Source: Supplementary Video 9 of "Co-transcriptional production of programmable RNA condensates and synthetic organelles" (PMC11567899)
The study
The authors design RNA strands meant to fold, while being transcribed, into four-armed "nanostars" whose arm ends (kissing loops) are designed to pair only with nanostars of the same type. They transcribe them from DNA templates with T7 RNA polymerase, in bulk or in "synthetic cells", which are water-in-oil droplets with no living cells.

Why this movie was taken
It follows droplets transcribing three nanostar types at once. Left panel: A, B and C. Right panel: A, B and C̃, which has the same kissing loops as C but no fluorescent aptamer. A carries the malachite green aptamer (red), B the Broccoli aptamer (cyan), C both (red plus cyan, white); C̃ has no signal of its own. Time-lapse epifluorescence at 30 °C, every 15 min for 10 h, then every 30 min; contrast enhanced. The printed clock (h:min:s) runs from 00:15:00 to 48:30:00, counted from the start of imaging, which began 1–2 h after mixing. Scale bars 50 µm.

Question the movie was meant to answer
How is the RNA signal distributed inside the droplets over time, and does it differ between the two panels?

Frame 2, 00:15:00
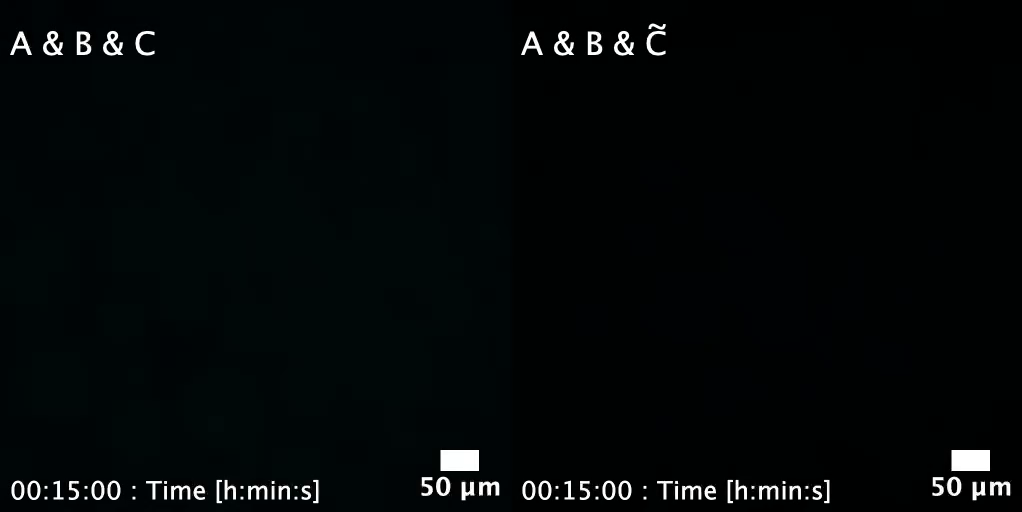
Each water-in-oil droplet here is a cell-free reactor: T7 RNA polymerase reads DNA templates and releases RNA strands that should fold, as they are made, into four-armed nanostars. Kissing loops at the arm ends pair loop to loop; because each star offers four weak, reversible bonds, enough stars of one type should link into a network and condense out of solution, much as multivalent RNAs and proteins do in cellular condensates. The aptamers report this RNA only once folded and bound to their dyes: malachite green aptamer marks A, Broccoli marks B, and C carries both. The experiment asks whether three types made together sort into separate phases by loop identity. Replacing C with unlabelled C̃ keeps the same loops, so any third phase would have to be inferred from where A and B are absent.

At 15 minutes of imaging, little folded aptamer has accumulated, although transcription has probably been running for an hour or more. The A, B and C droplets give only a faint, diffuse haze, slightly stronger in the Broccoli channel, and the C̃ panel is almost dark. Neither shows condensates. The haze may be dilute RNA or unbound-dye background, and its blocky outlines are compression, so the panel difference says little yet.

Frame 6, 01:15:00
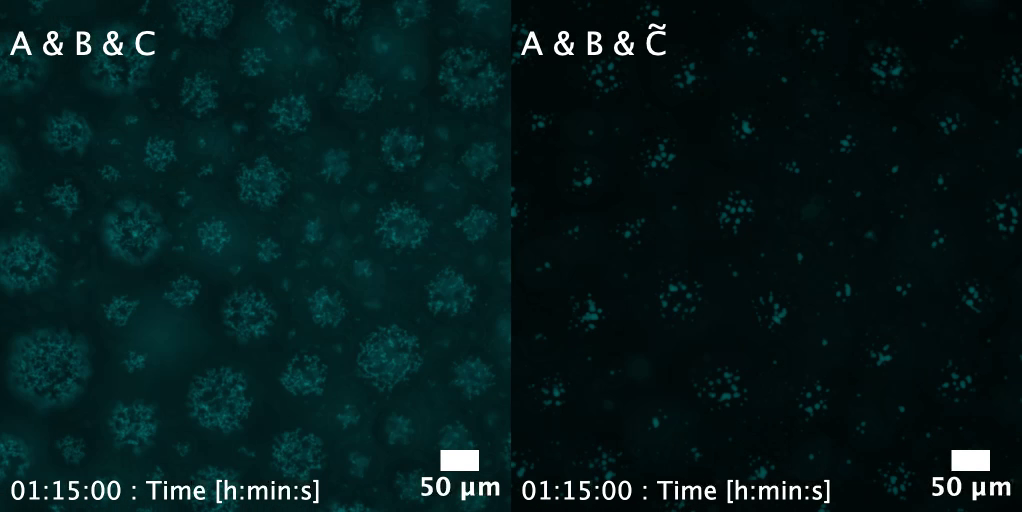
Nanostar RNA has now passed the level at which it condenses, and many condensates nucleate inside each droplet. In the A, B and C droplets, faint specks appear by 00:30 and become a branched mesh by 00:45, which then mainly brightens as transcription adds RNA. In the C̃ droplets, specks follow about 15 minutes later and grow into separate, compact bodies, probably by adding new stars and merging with neighbours.

The signal is almost all Broccoli, so the bodies in the C̃ panel should be B, with A and C̃ perhaps filling the dark gaps. With C present, two Broccoli-bearing species are visible. In this study's droplets making C alone, the same branched Broccoli mesh has formed by this time, whereas droplets making B alone hold compact bodies. The mesh is therefore probably mostly C's own slowly relaxing network, with B among it. Malachite green signal is not yet evident, so A cannot be located, B and C cannot be told apart, and sorting is unproven. The C-only droplets also show Broccoli well before malachite green, although both aptamers sit on one strand, so the missing signal need not mean that A or C is scarce.

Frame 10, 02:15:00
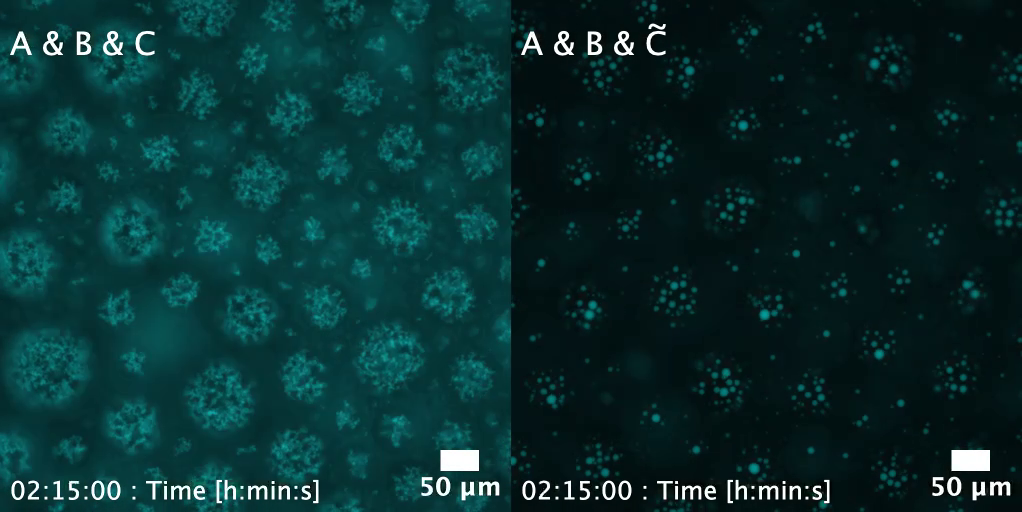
The B condensates in the C̃ droplets now behave like slow liquids. The uneven clusters of 01:15 become round, brighter bodies, mostly by 01:45, and then mainly grow. Rounding requires kissing loops to break and re-form so that surface tension can reshape the network. Neighbouring bodies nevertheless stay largely separate, perhaps because unseen A and C̃ condensates lie between them.

In the A, B and C droplets, transcription thickens and brightens the mesh, but its branches keep much the same layout and do not round up. Since B relaxes in the other panel, a gel of B stars is unlikely. In this study's single-type droplets, A and B gather into round bodies within hours while C alone keeps a mesh, so C's own slow relaxation is the likeliest cause, with B probably caught among its branches. Why C is slow is not shown: its two aptamers or the amount made could matter. The haze rises between droplets too, so it does not measure dissolved RNA.

Malachite green signal is still not clearly evident, so three-way sorting remains unproven.

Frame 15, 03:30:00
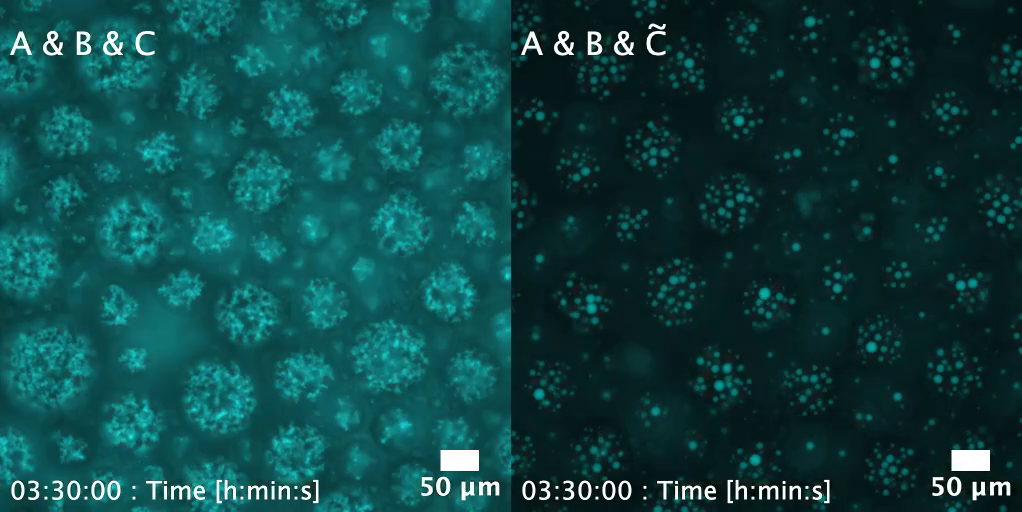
Malachite green aptamer is probably now becoming detectable, giving the first hint of where A sits. In some larger C̃ droplets, faint patches of its signal lie beside or between the B bodies by 03:30, rather than on them. That is what separate A and B condensates would look like, but the signal is barely above background. C̃ would have to occupy any remaining unlit space.

The B bodies stay round and distinct, with little obvious fusion, so they are now mainly gaining RNA. More become visible in the large droplets, but focus shifts around 02:45, so this need not be new nucleation.

In the A, B and C droplets, continuing transcription brightens and thickens the Broccoli mesh, while several gaps become rounder. Rounded gaps suggest unseen condensates, probably A, pressing into the mesh, though coarsening of the mesh itself could do the same. Brighter knots may be B- or C-rich, or simply thicker; without clear malachite green signal on the mesh, C still cannot be told from B.

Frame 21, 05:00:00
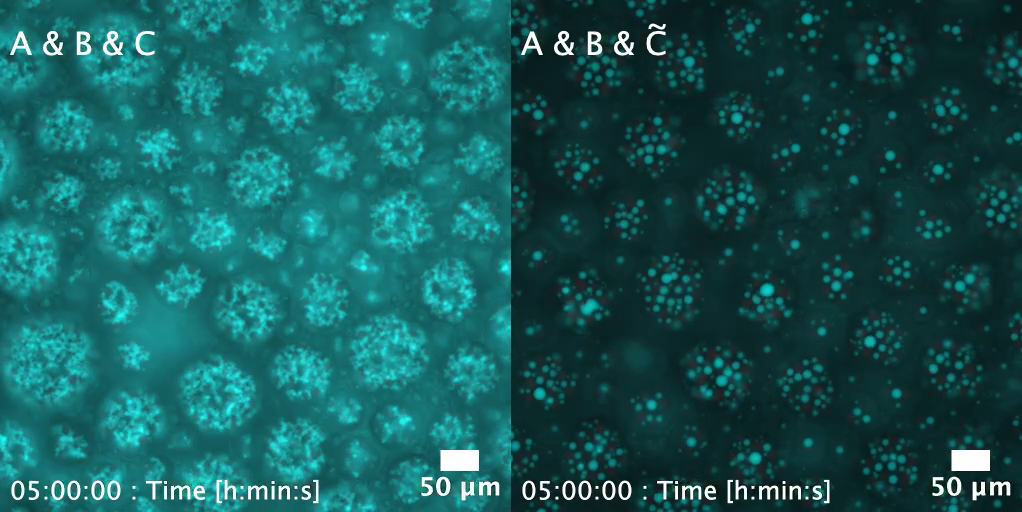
A is now emerging as its own phase in the C̃ droplets. Malachite green patches that were barely detectable at 03:30 appear in more of the large droplets by 04:30 to 05:00, beside and between the B bodies rather than over them. This strengthens the reading that A and B stars do not share a network, though the signal is still weak. Because the B bodies keep their arrangement as A appears, A condensates were probably already there and are only now bright enough to see. The B bodies enlarge modestly and stay round, so transcription still seems to feed them, with at most a little local fusion. C̃ remains unseen.

In the A, B and C droplets, the Broccoli mesh brightens but barely rearranges over 90 minutes, as expected if touching condensates or slow bond exchange hold it in place. At most, a trace of malachite green shows in its gaps, so A's position there, and any split between B and C, remains unresolved.

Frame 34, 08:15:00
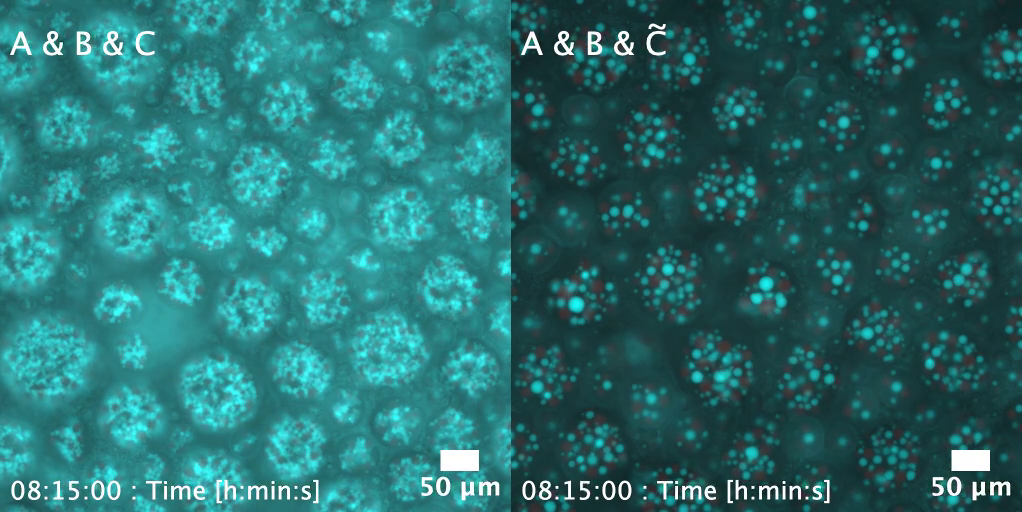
A now shows plainly that it condenses separately from B in both droplet types. In the C̃ droplets, malachite green signal strengthens steadily into rounded patches, many about the size of B bodies, nestled against or between them. Blended signal in a few crowded spots is probably condensates overlapping in depth. The brightening need not mean that A was made late. In this study's droplets making C alone, where one strand carries both aptamers, Broccoli has reached about nine-tenths of its final level by 08:15 and malachite green only about a quarter, so malachite green signal lags the RNA itself.

B remains liquid: in one droplet, a lobed B body rounds by 05:30 and is larger and brighter by 08:15. Elsewhere B bodies shift, crowd together and in places probably fuse. B thus relaxes and merges with itself while A persists alongside it, as expected if kissing loops pair only like with like. Unlit spaces remain, but cannot yet be assigned to C̃.

In the A, B and C droplets, small malachite green spots appear from about 06:00 within gaps of the Broccoli mesh, supporting the earlier guess that A fills some of them. The mesh largely keeps its layout, as C alone also does at this age, but C's dual signal is still not distinguishable.

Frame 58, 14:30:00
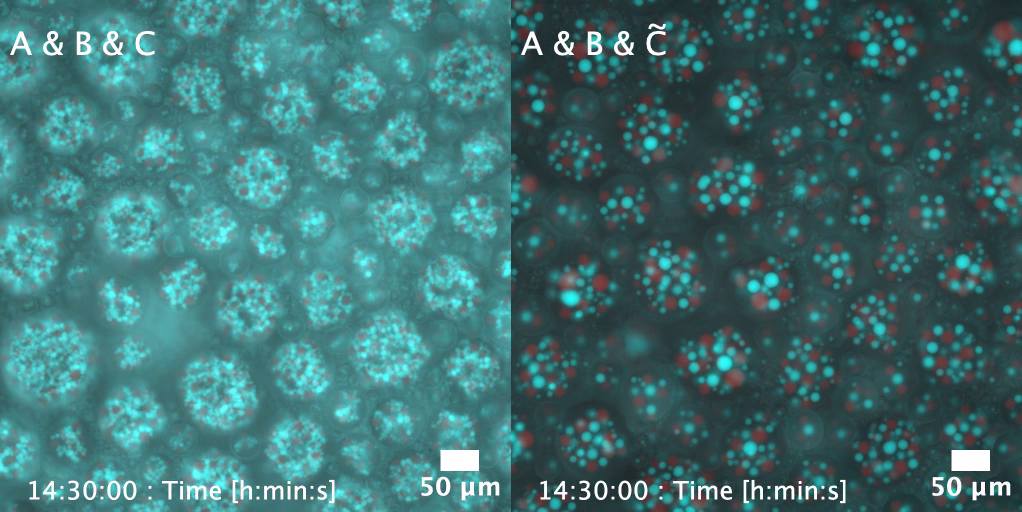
A now clearly forms its own liquid phase in the C̃ droplets. Its malachite green patches brighten steadily over these six hours and round into bodies rivalling B's in size, so A's kissing loops must also exchange fast enough for surface tension to shape the network. A and B bodies sit in contact yet neither engulfs the other, as expected if unlike loops do not pair. A few pale, blurred bodies carry both signals, most likely A and B stacked in depth rather than mixed.

B is coarsening slowly: in one large droplet an elongated central cluster becomes a single round body by 10:30, then enlarges. B's total Broccoli signal levels off by about 11:30, so later enlargement is probably mostly fusion rather than new RNA. Some unlit gaps persist where C̃ could sit, but empty solution would look the same.

In the A, B and C droplets, A spots become plainer in the gaps while the mesh keeps its layout and turns somewhat more knotted. Many Broccoli-bright knots now also carry more malachite green than their immediate surroundings, as dual-labelled C should. That is rare for B bodies in the C̃ droplets, so it is not just a rising background. The knots are still too small and crowded to separate B from C cleanly.

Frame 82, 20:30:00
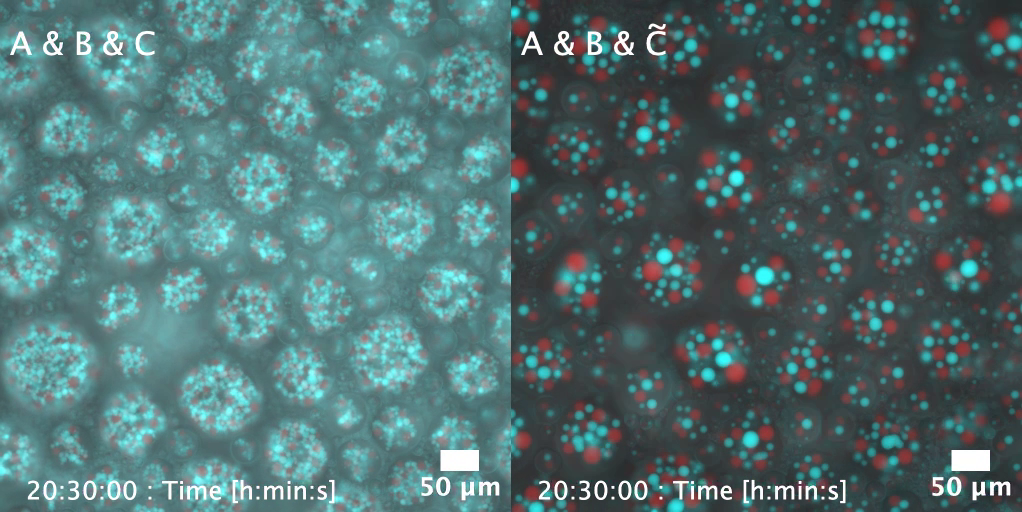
Coarsening by fusion now dominates in the C̃ droplets, and it stays within each species. In one mid-sized droplet, neighbouring B bodies crowd together by 18:30, join by 19:30 and form a single round sphere by 20:30, while A lobes beside them also become one round body. Like loops re-pair across a contact, whereas A and B touch for hours without blending. Several pale bodies resolve into plain malachite green, supporting the earlier view that they were A and B overlapping in depth.

Malachite green brightens while Broccoli stays level. C-only droplets show the same split between two aptamers on one strand, so this is better read as malachite green signal developing slowly than as A still accumulating. C̃ remains unseen.

In the A, B and C droplets, the mesh keeps its layout but becomes more beaded, with A spots plainer in its gaps. About six in ten Broccoli-bright beads carry extra malachite green over their surroundings, against almost none in the C̃ droplets, so beads of B and of dual-labelled C are probably separating, although crowding still blurs them. Slow coarsening here fits C's own network, which in droplets making C alone is still thick and lobed at this age.

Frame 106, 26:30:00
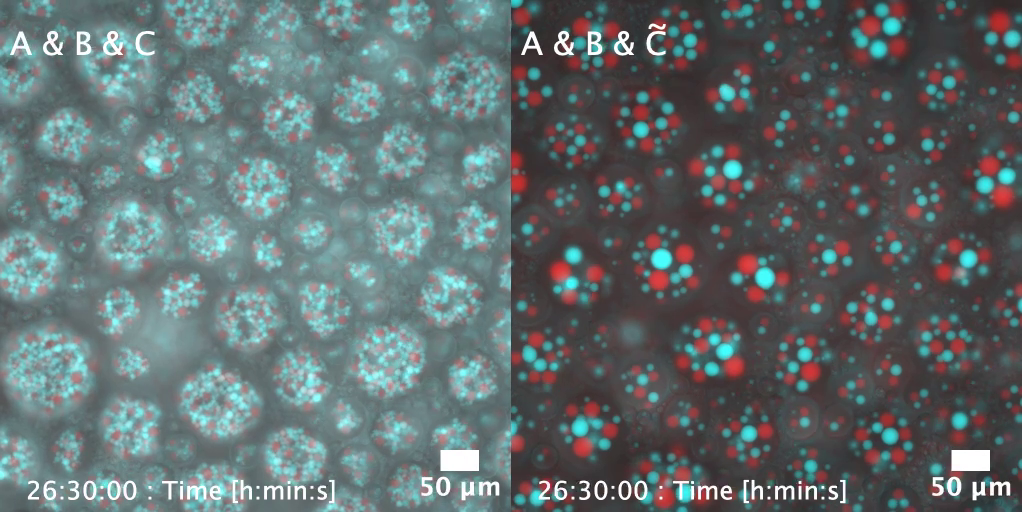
The C̃ droplets keep coarsening by like-with-like fusion, and one merger gives B's pace. In a large droplet two B spheres draw together by 23:30, form a single lobed body by 24:30 and are round by 25:30. The merged sphere is about 28 µm wide and its elongation decays with a time constant of roughly 45 minutes, where many protein condensates need seconds to minutes. Slow kissing-loop exchange probably makes the RNA network this viscous, while surface tension still wins; another kissing-loop nanostar took about three hours to relax at 40 °C (PMC11289419). A neighbouring droplet repeats the merger, its lobed B body at 23:30 being round an hour later. A bodies touch these merging spheres without blending. Because contact allows fusion, like bodies that stay separated by unlit gaps fit C̃ condensates acting as spacers, though solution or depth could also separate them.

In the A, B and C droplets, A spots become plainer and the mesh more granular, without wholesale rearrangement. One smaller droplet holds an unusually large Broccoli-bright body, and malachite green covers part of it, so it is probably C with B pressed against it. The mesh looks paler overall because malachite green keeps rising while Broccoli barely changes, but the extra malachite green on many grains is local, as C should show.

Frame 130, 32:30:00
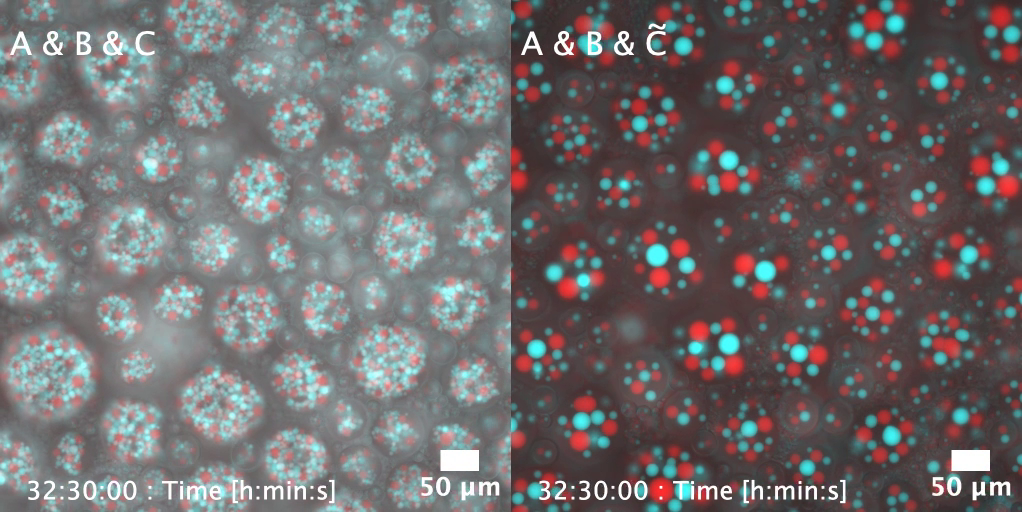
The C̃ droplets keep coarsening, and A now shows the same liquid behaviour as B. In one large droplet, neighbouring A bodies meet around 28:30 to 29:30, are joined by 30:30 and form a single round body by 31:30. The A body, about 26 µm wide, loses its elongation with a time constant of roughly 35 minutes, close to the pace measured for B, so the two networks probably have similar bond lifetimes and viscosities. B repeats its own mergers: a lobed body at 27:30 is round an hour later, and a large sphere appears to absorb small neighbours. B bodies fall by about a tenth in number while their total area does not grow, so fusion now outweighs new RNA. Malachite green still brightens, but it does so on C-only strands too, so this is weak evidence for more A. A and B still touch without blending, and the unlit gaps where C̃ could sit persist.

In the A, B and C droplets, the mesh becomes more granular, with A spots plainer and Broccoli-bright beads set among paler grains. About half of the Broccoli-bright grains now stand out locally in malachite green as well, against about one in a hundred in the C̃ droplets. That fits B and C separating at fine scale, since rising background would affect all grains alike. Their domains stay far smaller, without comparable large-scale fusion.

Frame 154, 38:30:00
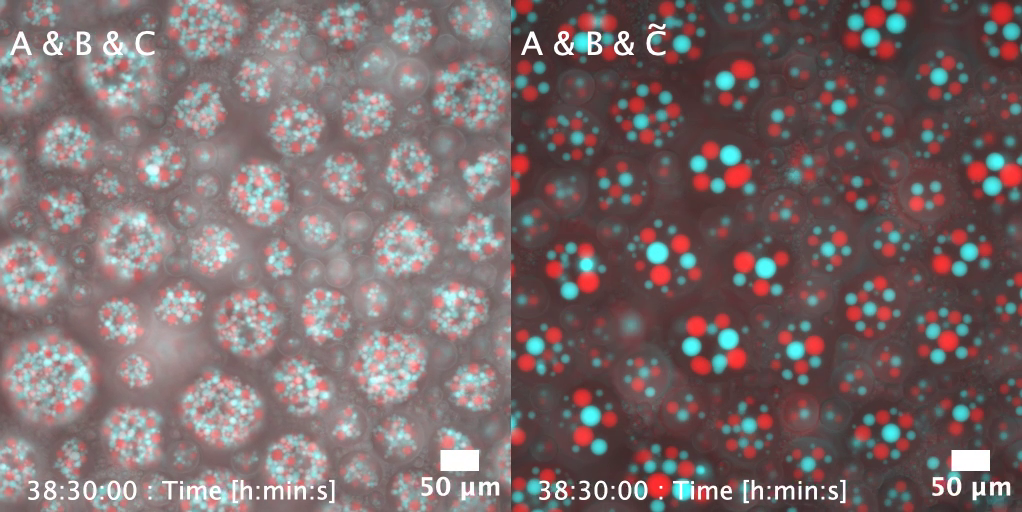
Fusion in the C̃ droplets is slower but still species-specific, probably because fewer like bodies now touch. In one large droplet, two touching B bodies become a single oval by 33:30 and a sphere by 34:30, matching the earlier relaxation pace. By 38:30, A bodies in two other large droplets have become elongated, apparently partway through merging, so the A network is still fluid after nearly 40 hours.

One cluster rotates within its droplet between about 33:30 and 36:30 while its A and B bodies largely keep their neighbours. The bodies thus move as a packed assembly. Another droplet opens a rounded unlit space ringed by A and B bodies. Unseen C̃ condensates could fill it and hold like bodies apart, but solution remains possible.

In the A, B and C droplets, domains stay small and mostly in place. Dual-signal grains stand out better among malachite green and Broccoli-rich ones. Malachite green is rising in the background as well, but these grains exceed their own surroundings, which B bodies in the C̃ droplets do not, so C as a third phase is now likely.

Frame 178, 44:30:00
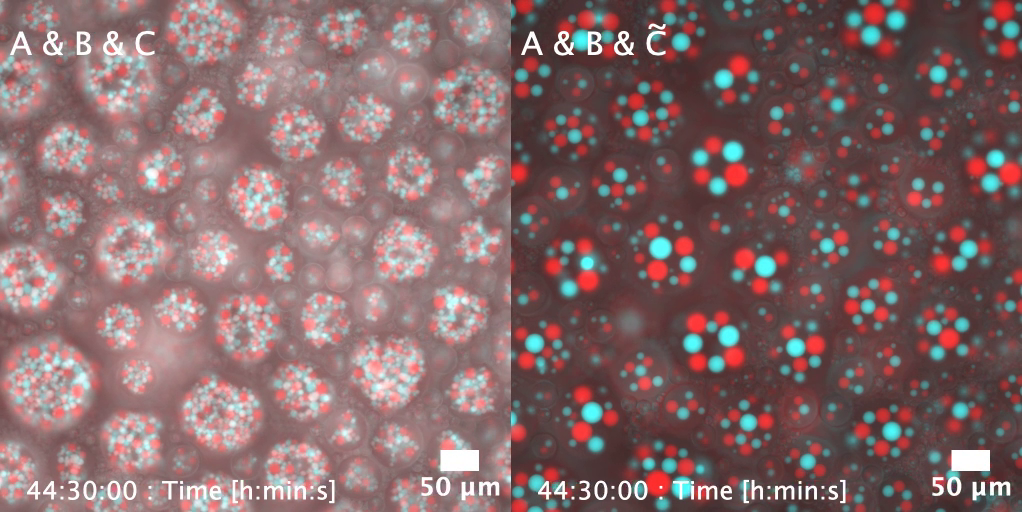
The C̃ droplets are nearing a slow, late stage in which the remaining mergers are few and local. The elongated A body noted at 38:30 in one large droplet rounds by about 39:30, and in the same droplet a small lobed B body seen at 42:30 is round an hour later. Both networks thus still relax in about an hour, so coarsening is probably limited by how rarely like bodies meet rather than by hardening. A and B remain side by side, and the unlit space ringed by them persists, consistent with C̃ spacers.

In the A, B and C droplets, three kinds of grain are now easier to tell apart: malachite green only, Broccoli only, and pale, compact grains carrying both. A paling background would tint all grains alike, so pale grains beside plain Broccoli ones make a separate C phase more likely, although crowded grains may still overlap in depth. The grains look rounder but largely keep their places, probably because C relaxes slowly, as it does when made alone, and because each grain is boxed in by unlike neighbours.

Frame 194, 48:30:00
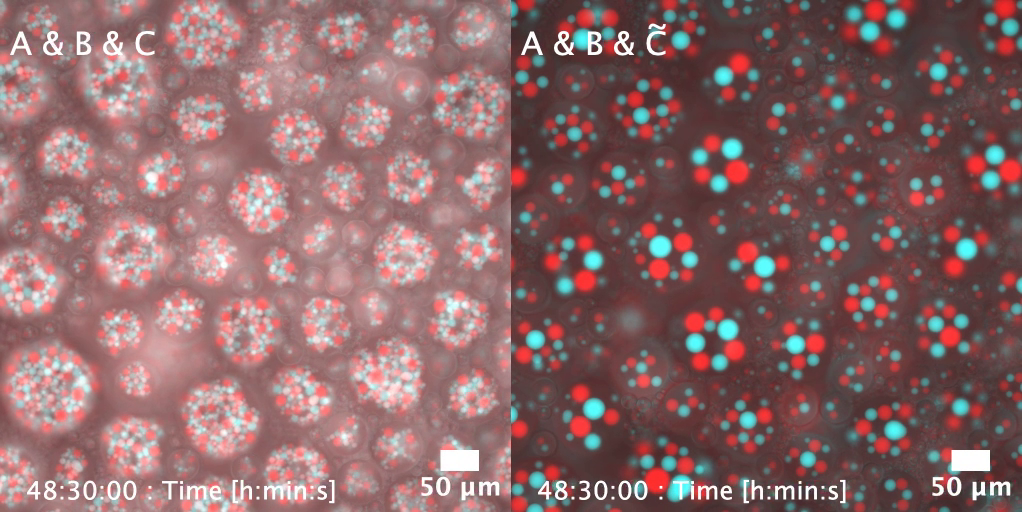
The synthetic cells end with A and B still sorted, and B is still fluid after two days. In one large C̃ droplet two B bodies touch by 45:00, form a lobed body at 45:30 and are round by 46:30. Their elongation decays with a time constant of about 45 to 50 minutes, the same pace as a day earlier, so the network has not hardened measurably. Elsewhere little merges. Lit A and B bodies still ring an unlit space, which suits C̃ but does not prove it.

In the A, B and C droplets, malachite green, Broccoli and dual-signal grains keep their places and remain distinguishable, best explained as three phases, each joined by its own kissing loops. About half of the Broccoli-bright grains carry extra malachite green, as expected for a mix of B and C, whereas essentially none do in the C̃ droplets.

The fine grain of these droplets most likely comes from C. In droplets making C alone, many condensates are still lobed or pierced by holes at 48:30, while A and B alone are round. C̃ has the same loops, so the aptamers or the amount of RNA made probably set the difference, but the movie cannot say which.

